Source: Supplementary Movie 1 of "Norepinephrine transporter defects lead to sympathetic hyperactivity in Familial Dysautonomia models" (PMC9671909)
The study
The authors make sympathetic neurons from human pluripotent stem cells of patients with familial dysautonomia and of healthy controls, and compare their development and function. To test neurons on a target tissue, they also make cardiomyocytes from healthy stem cells for later co-culture with the neurons.

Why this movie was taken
It is part of the basic check of the cardiomyocyte differentiation, before any neurons are added. It shows a culture at day 7 of differentiation, grown on Matrigel in chemically defined medium, after CHIR99021 on day 0 and XAV939 on days 2-4. The cells come from a healthy control line, H9 embryonic stem cells and/or the C1 induced line; which one is not stated. Single greyscale transmitted-light view, apparently phase contrast, with no fluorescent marker or drug mentioned for the movie. The smooth, darker rounded areas at the bottom and right are not identified. 208 frames; frame interval, playback speed and scale are not given.

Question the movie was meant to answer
What activity, if any, does the culture show at this stage, and where in the field?

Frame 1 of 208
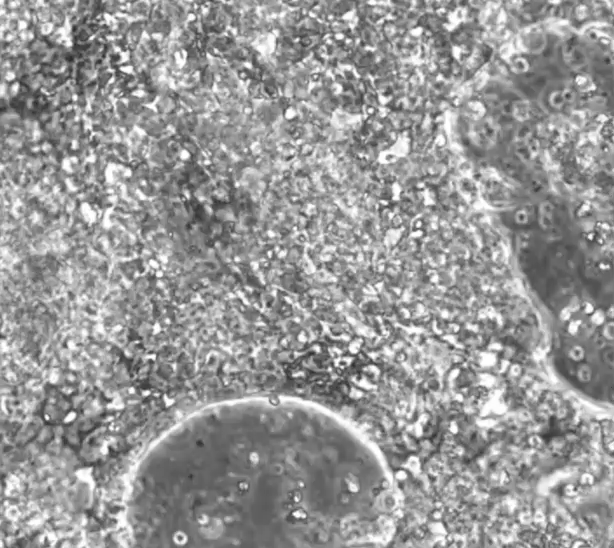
Seven days into differentiation, this culture should be crossing from cardiac progenitors to young cardiomyocytes. CHIR99021 inhibits GSK3 and so switches on Wnt signalling, driving pluripotent cells into mesoderm; XAV939 then stabilises axin and shuts Wnt down, steering that mesoderm toward heart. In comparable protocols, spontaneous beating begins around days 7–10. Immature cardiomyocytes pace themselves: the membrane drifts to threshold, calcium enters and is released from internal stores, and new sarcomeres shorten. Gap junctions pass the excitation on, so coupled cells contract together, while non-cardiac neighbours are pulled passively. The movie asks whether such activity has begun without any neurons, and which regions take part.

The cells now form a dense, apparently multilayered sheet, so crowded that single outlines are hard to follow. Phase-bright round bodies scattered over it are probably dying or loosely attached cells, common after these Wnt manipulations. Two smooth areas interrupt the sheet, each bordered by a bright, curved rim. They may be gaps where the sheet has retracted under its own tension, with loose cells inside, but fluid-filled domes or flat cell layers are also possible. Phase contrast cannot show which cells are cardiac, and one still frame cannot reveal beating; rhythmic, recoiling displacement would be the evidence.

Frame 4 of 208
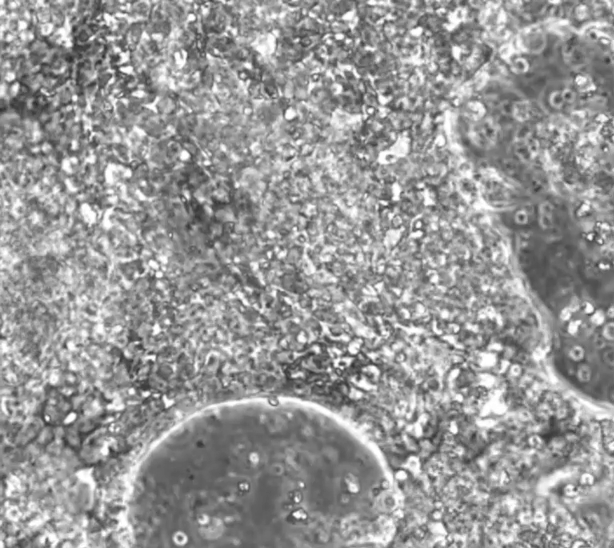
The culture is close to mechanical rest, but not uniformly still. Cells around the right-hand smooth area hold their places. The sheet around the lower area and the small cell on its rim settle by less than a tenth of that cell's width or so. A stage movement would have carried both regions, so this is probably real local slip in the tissue.

The small settling could be the tail of a recoil from a contraction before the recording began, with calcium being pumped back into stores or out of the cell while the membrane drifts toward its next threshold. It could also be slow creep under steady tension. Three frames cannot separate these, nor show that the cells are excitable, because nothing has yet repeated. The stretch does give a near-resting position against which a later pull and recoil can be judged.

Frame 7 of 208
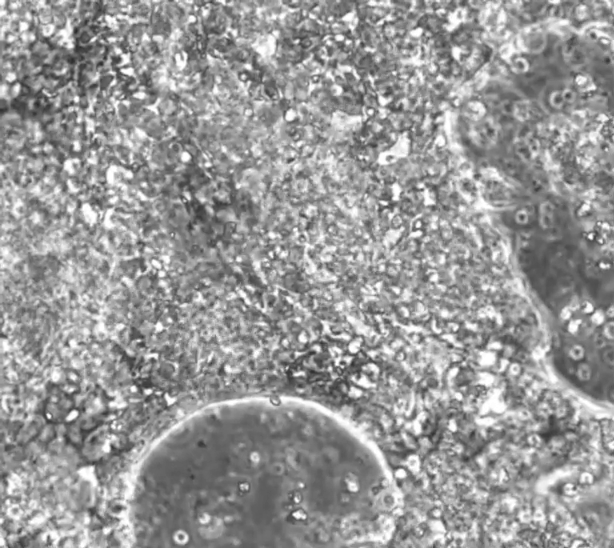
The sheet begins a contraction that draws tissue inward from several sides. Cells left of the lower smooth area lead, moving up and inward by about a quarter of the rim cell's width. Tissue in the far corner above that flank moves down and inward, and the strip between the two smooth areas moves toward the middle of the sheet. Opposed movements converging on the interior cannot come from stage drift and point to shortening there.

The right side joins late: cells in the right-hand area are still at frame 6 and shift only slightly at frame 7, and those at the far upper edge do not move. Coupled cardiomyocytes near the lower left have probably reached threshold first, with rising calcium engaging their young sarcomeres. The delay could be excitation passing from cell to cell, or load building up across a soft sheet. The pull has not yet recoiled, so one-way contraction by non-cardiac cells remains possible.

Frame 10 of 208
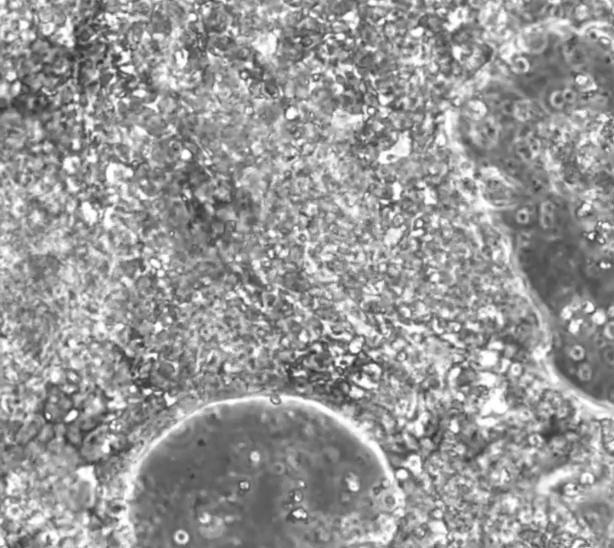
The contraction now moves across the sheet, with one side letting go while the other still pulls. The flank left of the lower smooth area has stopped advancing and starts back, and the far corner above it is already springing back clearly. At the same time cells in the strip between the areas, the lower right-hand rim and the round cells inside that area shift toward the right.

This sequence is hard to explain by a single shortening spot dragging a passive sheet, since distant tissue would then follow and relax nearly together. It fits excitation passing through gap junctions, so that cells farther along raise their calcium later and shorten as the first cells begin to clear theirs. Viscous lag in soft tissue could add to the delay, and the frames report movement rather than voltage or calcium. The early recoil on the left already makes one-way tensional creep unlikely.

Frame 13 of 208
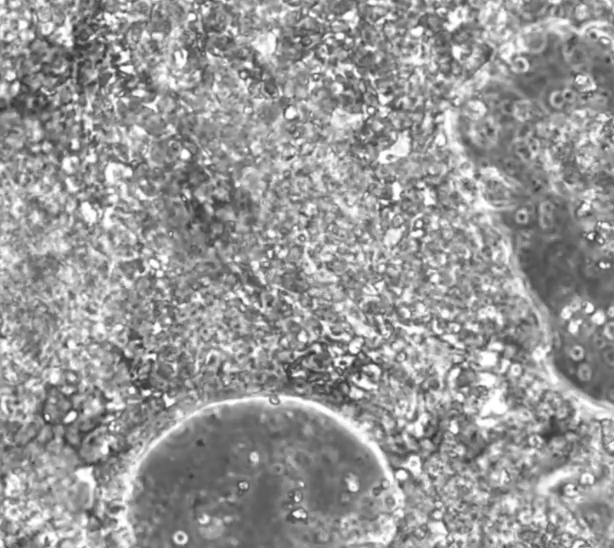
The tissue is relaxing on both sides of the field. Cells left of the lower smooth area slip back outward and down most, the small rim cell follows, and the strip and the round cells in the lower right-hand area also ease back by a smaller amount. Cells at the far upper right hardly move, which argues against stage drift. One pull followed by widespread recoil makes this a probable beat, though it has not yet repeated.

If these are cardiomyocytes, calcium is now being pumped back into stores and out of the cell, so cross-bridges detach and the stretched junctions and matrix spring back. The return is unhurried compared with the pull.

Small bodies within the lower smooth area also ease outward. They may rest on a thin cell layer or dome coupled to the sheet, or be carried by fluid the moving walls displace, so this does not settle what the area is.

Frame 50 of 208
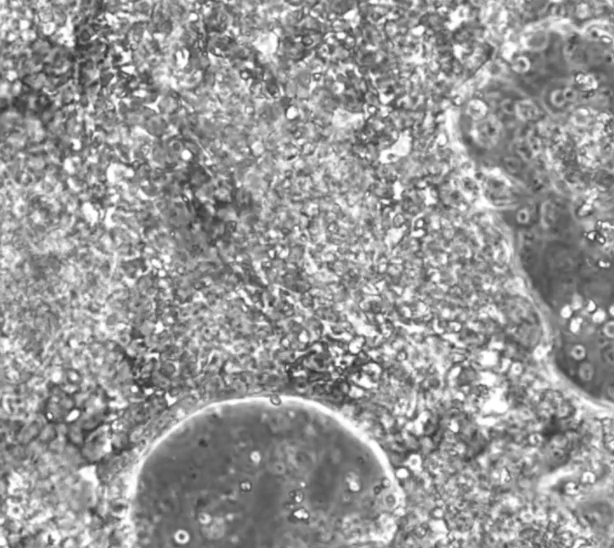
The culture beats by itself. The pull repeats with greatest displacement around frames 19, 30 and 41, and the next is half developed at frame 50. The cycle is regular, about 11 frames, as expected of a stable intrinsic pacemaker with no neurons present; the true rate is unknown without a frame interval.

Most of the field takes part, including the strip between the smooth areas and the lower right-hand rim; only the far upper right is nearly still. Each beat starts in the sheet along the left flank of the lower area and reaches tissue beside the upper right-hand area about two frames later, nearly a fifth of the cycle. The repeated order fits a contraction wave conducted through coupled cardiomyocytes, although some regions may just be pulled.

Bodies inside the lower area move with the beat, those near the left rim about as much as those farther across. They are therefore linked to the sheet through a layer or through fluid. A small shared offset of the whole field since frame 13 is best read as stage drift.

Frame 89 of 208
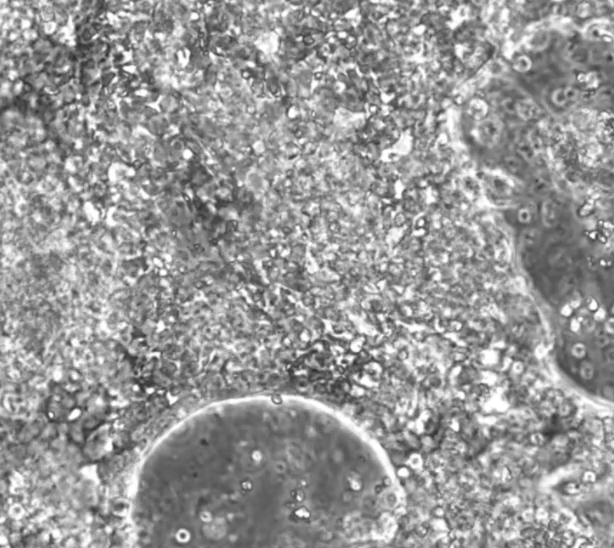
The culture keeps beating but has slowed a little. Contractions are greatest near frames 52, 65 and 78, with another half developed at frame 89, so the cycle has lengthened from about 11 to about 13 frames. The pull still takes about four frames; the extra time lies in the return and rest. A change in recording speed would have stretched both, so the pacemaker has probably slowed. Slower drift of the membrane to threshold, or slower calcium removal, could do this; cooling on the microscope stage is a plausible but unseen cause.

Each beat still runs from the left flank of the lower area toward the far upper right, and the strip between the areas shifts with it. Cells keep their neighbours and both rims keep their curvature, so the strain is largely elastic.

Frames 50 and 89 fall at the same point in a beat. The similar offset of cells everywhere between them is therefore stage drift, not lasting contracture.

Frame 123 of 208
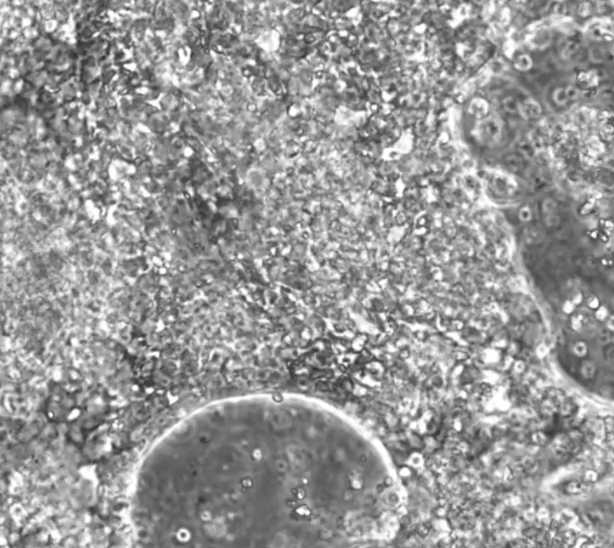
The culture continues to pace itself at a steady rate. Contractions are greatest near frames 91, 103 and 116, about 12 frames apart, slightly quicker than the longest cycle before. By frame 123 the sheet has almost finished relaxing: the flank, the rim cell and the dark cluster have slipped back, and the strip has moved back away from the interior. Full recoil between beats implies that calcium is cleared well enough for sarcomeres to release before the next threshold.

The wave keeps its direction, starting near the left flank of the lower area and finishing at the upper right. A fixed leading region suggests one dominant pacemaker entraining the rest, on that side or beyond the field edge.

The field as a whole has drifted slightly farther up and across. Round cells in the lower part of the right-hand area have begun to go a little farther than the rim beside them, so they are probably loosely attached or slowly moving on their own.

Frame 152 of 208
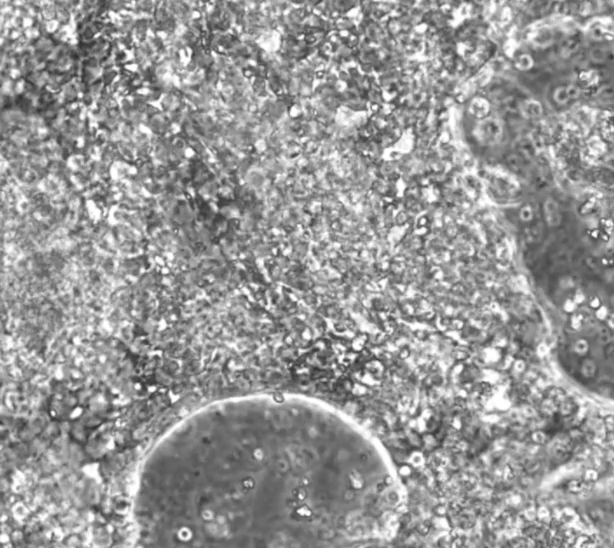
The culture remains in steady, self-paced beating. Contractions are greatest near frames 128 and 141, and the next is half developed at frame 152, with a cycle close to 13 frames. From frame 140 to 152 most of the tissue goes through the later part of a contraction, relaxes and is pulled in again, so it ends close to where it began.

The flank left of the lower smooth area sits farther inward than at frame 123 because the two frames catch different moments: frame 123 was almost fully relaxed, and at frame 152 this leading region is already shortening while the right side has barely started. The difference needs no lasting contracture.

Both rims stay attached and the dense sheet keeps its neighbours, so junctions and matrix carry the repeated load elastically. Inside the lower right-hand area some round cells have now moved about a tenth of the rim cell's width beyond the rim beside them. These are probably loose or weakly attached cells rather than part of the contracting sheet.

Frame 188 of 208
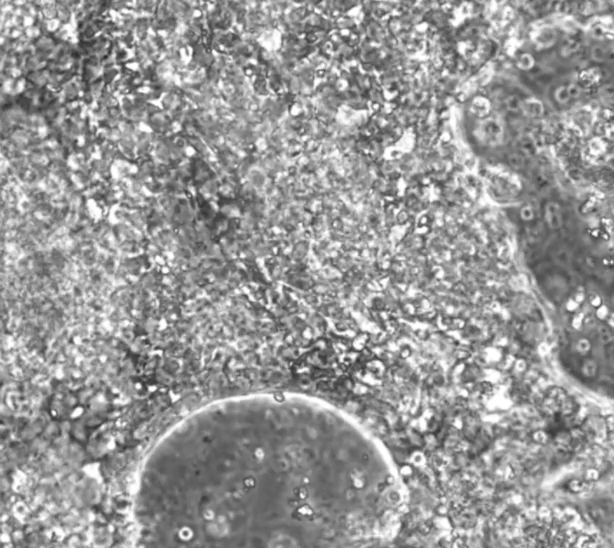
The culture keeps its mechanical balance, with self-paced beating continuing across most of the field. Contractions are greatest near frames 154, 167 and 179, about 12 frames apart, and another is half developed at frame 188. Frames 176 and 188 catch the same moment of successive beats, which is why most cells end near where they began. Between them the tissue moves by up to about a fifth of the rim cell's width and returns; the strip between the smooth areas takes part.

Frames 152 and 188 also fall at the same point in the cycle. The flank left of the lower area is no farther inward relative to the rest of the field, so tension is not building and the earlier inward position was beat phase. The offset left over is small, shared and best explained by stage drift.

The sheet remains attached along both rims and its cells keep their neighbours. Loose round cells in the lower right-hand area keep shifting slightly against the rim, separate from the beat.

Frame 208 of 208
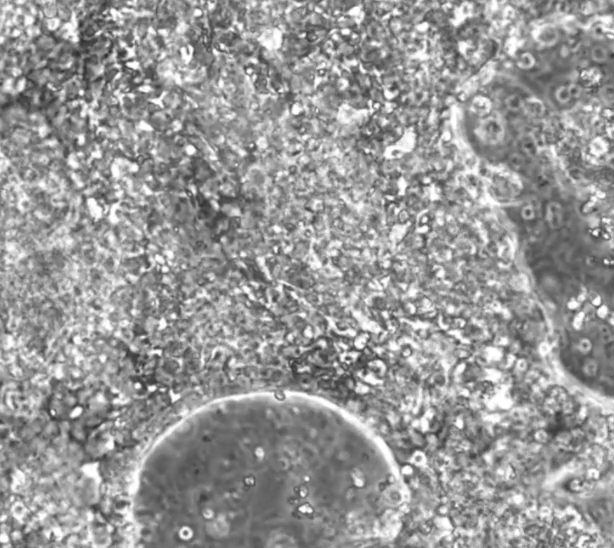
The culture completes two more self-paced contractions before the movie ends, greatest near frames 190 and 203, and is relaxing at frame 208. In the last one the dark cluster above the lower smooth area and the small rim cell move toward the right-hand area, then fall back as the flank, strip and right-hand rim recoil together. Calcium clearance presumably lets cross-bridges detach and stretched junctions and matrix recoil.

The flank left of the lower area sits farther outward than at frame 188, while cells in the right-hand area have shifted slightly the other way. Stage drift cannot move them in opposite directions. It fits a travelling contraction in which the left side, first to shorten, is also ahead in relaxing.

Overall, small, regular contractions cross most of the field without neurons, in the same order each time and with no loss of strength that I can see. The movie cannot identify individual cardiomyocytes or the true rate, or fully separate active shortening from passive pulling.

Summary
This day 7 culture beats spontaneously and rhythmically, so it very probably contains young, coupled cardiomyocytes that pace themselves. Seventeen contractions occur in 208 frames. Each pulls tissue by up to about a quarter of the small rim cell's width, in about four frames, and lets it recoil over seven to nine. The cycle is about 11 frames up to frame 50, lengthens to about 13, then stays near 12; the true rate is unknown.

The beat travels. Tissue along the left flank of the lower smooth area moves first, the middle of the sheet and the strip between the areas follow, and tissue by the upper right-hand area moves about two and a half frames later. This order holds in every beat. Opposite sides converge and early regions relax while late ones still pull, which fits a conducted wave.

Beneath the beats the whole field shifts slowly in one direction, which is stage drift. The sheet keeps its arrangement, but some round cells in the lower right-hand area move a little beyond that drift.

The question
The movie answers this well: the culture contracts spontaneously and rhythmically before any neurons are added. In a related protocol using CHIR99021, then IWP2 with XAV939, contraction was also first seen at day 7 [PMC6831300]. Video encoding is not a credible alternative, because the interval varies from 11 to 14 frames and direction and timing differ across the field.

Most of the sheet takes part. Displacement is largest on the left flank of the lower area and in the far corner above it. Local shortening is strongest in the interior above the lower area and toward the strip, so the tissue that moves most is not necessarily what shortens most. The upper right-hand area moves least. Contents of the lower area move with each beat, so they are linked to the sheet through a layer or fluid. The movie cannot say which cells are cardiac, or how much of the motion is passive.

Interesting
First, the fixed order suggests one dominant pacemaker near the lower left flank or beyond the field edge, with excitation crossing the field in about a fifth of a cycle. Large propagating calcium waves occur in day 7 cardiac cultures from mouse embryonic stem cells [PMC5059139]. I am confident of the order and moderately so that it is electrical; mechanical lag could contribute. Calcium imaging with a gap-junction blocker, and with blebbistatin to stop motion, would test it.

Second, the cycle lengthens after frame 50 while the pull keeps its duration, so the slowing lies in recoil and rest. Cooling on the stage or a drifting pacemaker could explain it. My confidence in the slowing is good, in its cause low. Recording at controlled temperature with a clock would decide.

Third, recoil is about twice as slow as the pull, which could reflect slow calcium removal by immature stores or viscous tissue. Comparing calcium decay with recoil, with and without SERCA inhibition, would separate these.

